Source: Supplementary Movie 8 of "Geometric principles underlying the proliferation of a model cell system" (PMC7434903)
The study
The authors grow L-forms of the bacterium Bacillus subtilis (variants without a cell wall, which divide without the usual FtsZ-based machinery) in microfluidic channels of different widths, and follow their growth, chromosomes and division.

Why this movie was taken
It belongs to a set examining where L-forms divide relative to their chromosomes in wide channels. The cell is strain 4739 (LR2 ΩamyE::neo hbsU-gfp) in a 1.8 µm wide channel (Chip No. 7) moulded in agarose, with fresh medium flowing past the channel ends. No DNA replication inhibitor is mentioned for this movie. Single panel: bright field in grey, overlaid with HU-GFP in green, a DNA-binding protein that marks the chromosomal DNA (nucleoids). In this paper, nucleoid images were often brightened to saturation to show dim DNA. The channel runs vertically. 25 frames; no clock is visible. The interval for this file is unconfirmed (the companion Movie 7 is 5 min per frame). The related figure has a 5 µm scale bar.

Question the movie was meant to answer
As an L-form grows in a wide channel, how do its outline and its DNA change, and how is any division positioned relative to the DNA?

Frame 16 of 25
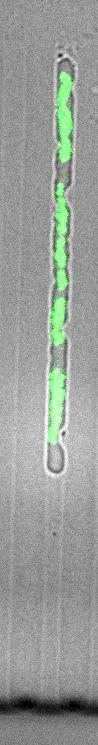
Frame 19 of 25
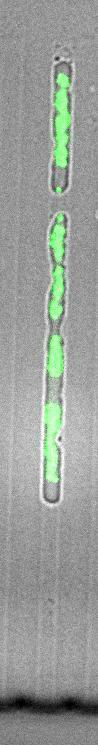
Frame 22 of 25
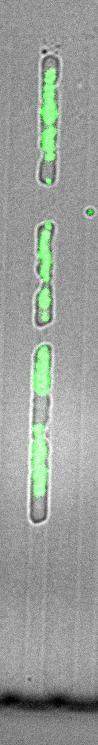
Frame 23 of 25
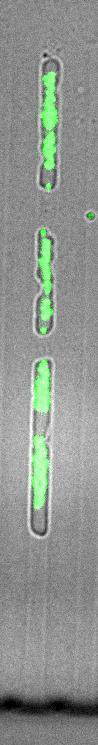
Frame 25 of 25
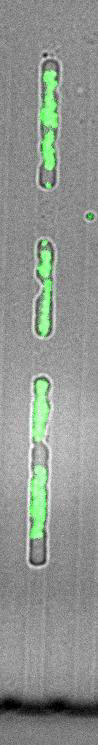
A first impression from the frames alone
Nucleoid extends backward into the closing neck, shortens at scission, then lengthens again. Frames 20-21 show the nucleoid's neck-side end reaching back toward the neck, against the direction of elongation, while its far edge hardly moves, so it becomes spindle-shaped. At frame 22, just after scission, it is shorter and blunt, and the DNA-free gap beyond it is briefly wider. By frames 23-25 the gap is back near its earlier size and the nucleoid has re-lengthened. The notes record the taper and blunting but not the recovery. Inference: the neck draws in DNA, or flow carries it, and scission releases or compresses it, so the nucleoid acts as a soft elastic body. A neighbouring DNA patch merging at frame 21 could explain part of the extension.

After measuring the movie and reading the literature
DNA patch joins nucleoid as neck closes
As a wall-less bacterium pinched in two, the DNA mass beside the neck seemed to stretch, shorten and stretch again; in this one event the stretch is mostly a separate DNA patch joining it, and the shortening is real but its cause, rounding of the new cell end or elastic recoil, cannot be told apart.

What would decide the cause - tagged DNA, a cytoplasmic tracer, faster and unsaturated images - is not available, so causes below are inferred from one event sampled every 5 minutes.

An L-form has no wall, and its neck can close slowly over a cell full of chromosomes. The first reader saw the nucleoid beside the second division site taper into the neck, shorten as the cells parted and lengthen again, and read it as elastic.

The outline changes are real, with corrections. The nucleoid measures 44, 43, 62, 52, 55, 58 and 63 px in frames 19-25. Nothing extends at frame 20; the 17 px backward step is all between frames 20 and 21. The shortening at frame 22 holds at thresholds 40-70 and is the largest of 56 comparable steps in the movie, which corrects my earlier view that it was within ordinary spread. The gap widening is ordinary: 6 of 35 gap steps rise as much.

The extension is mostly not stretch. At frame 20 a separate patch of 282 mask px sits across the neck. One frame later 86 px remains on the far side and the nucleoid has gained 224 px; the tapered tip alone is 192 px and the rest is about its former size. Two other thresholds agree. Afterwards the area stays near 800 px. The overlay is saturated, so this is area, not DNA mass.

The shortening has two live causes. A tapered neck becoming a round pole gives DNA more width. Recoil would look the same. The later lengthening, beyond what a released spring would do, comes with a thinner nucleoid and a new constriction.

The full sequence is seen in 1 of 5 measured scissions. Shortening is seen on 2 of 8 daughter sides: here, and in Movie 7, where two patches in a newly cut small cell merge and go from 33 to 23 px without lengthening again. Six sides do not shorten. One, in Movie 13, is a lone nucleoid with no DNA in the neck, so it could not test release of neck DNA.

The paper already says chromosomes pass through invaginations and are sometimes bisected. Supplementary Fig. 4 omits the two frames before this scission. In E. coli, DNA trapped at a constriction is moved into one daughter by FtsK, and chromosome blobs merge and split within minutes. What is left is a minor example of DNA clearing a closing neck, with a small elastic part not excluded.

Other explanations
1. Elastic stretch and recoil. For: the shortening is an outlier (1 of 56) and falls at scission; in Movie 7 frames 35-36 the DNA row in the newly cut small cell goes 33 to 23 px with 4% less area. Against: core keeps its size (647 v 615) while the extra is patch-sized; length returns to 63 px after release. In Movie 7 two patches merge and the length stays 23-25 px afterwards. Only 2 of 8 daughter sides shorten. As main cause of the whole sequence 0.07; as a part of the shortening 0.25. 
2. Bulk flow through the neck. For: neck holds DNA at frames 17-18, none at 19, DNA again at 20. Against: no cytoplasmic marker. Contributor 0.3. 
3. DNA translocase pumping. Known in walled E. coli (PMC5345879); untested here, 0.05. 
4. Display threshold. Extension and shortening persist at 40-70, but separation from upstream DNA at frame 21 is threshold-dependent. 0.1. The gap widening is ordinary variation. 
5. Focus or drift: shift about 3 px at most and shared by all edges; under 0.05.

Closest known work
PMC7434903 (source, opened), nearest: DNA passing through constrictions, bisection, fast re-centring after division. Does not describe this second division or length changes. 
PMC5345879 (opened): walled E. coli; trapped DNA moves into one daughter before separation, by FtsK. Same outcome, different machinery and a demonstrated motor. 
PMC6522522 (opened): E. coli chromosome blobs split and merge at a minute timescale; same kind of merging, no division. 
PMC6200837 and PMC12187137: seen in search only. 
Left as new: one timed example of a neck patch joining one daughter's nucleoid followed by a shortening at scission.

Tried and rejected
Tests the claim needs and that could not be run: tagged loci, a cytoplasmic tracer, sub-minute frames and unsaturated HU-GFP. 
Stretch of a fixed nucleoid rejected as main cause of the extension. Drift and repeated frames excluded. 
My first null (59 steps, SD 11 px) mixed in splits and merges and made the shortening look ordinary; the cleaner null reverses that and counts against a pure-noise reading. 
Of 8 daughter sides at 5 scissions: shorten 2 (Movie 8 frame 22 distal; Movie 7 frame 36 small cell, 33 to 23). Unchanged or longer 6: Movie 8 frame 19 proximal 94 to 96 and distal 92 to 106 (a lobe joined); Movie 8 frame 22 proximal row 103 to 103; Movie 7 frame 23 distal 86 to 95; Movie 7 frame 36 proximal 75 to 74; Movie 13 40 to 40. Movie 7 frame 27 was left out because a DNA piece was cut off. 
Withdrawn: I had called the 110 to 88 px change of Movie 7's lower cell (frames 35-36) a scission; it is a thin tail rounding up, not a cut. A third large step, Movie 7 frames 31-32, is a split. Automatic neck widths were noisy and used only with images.

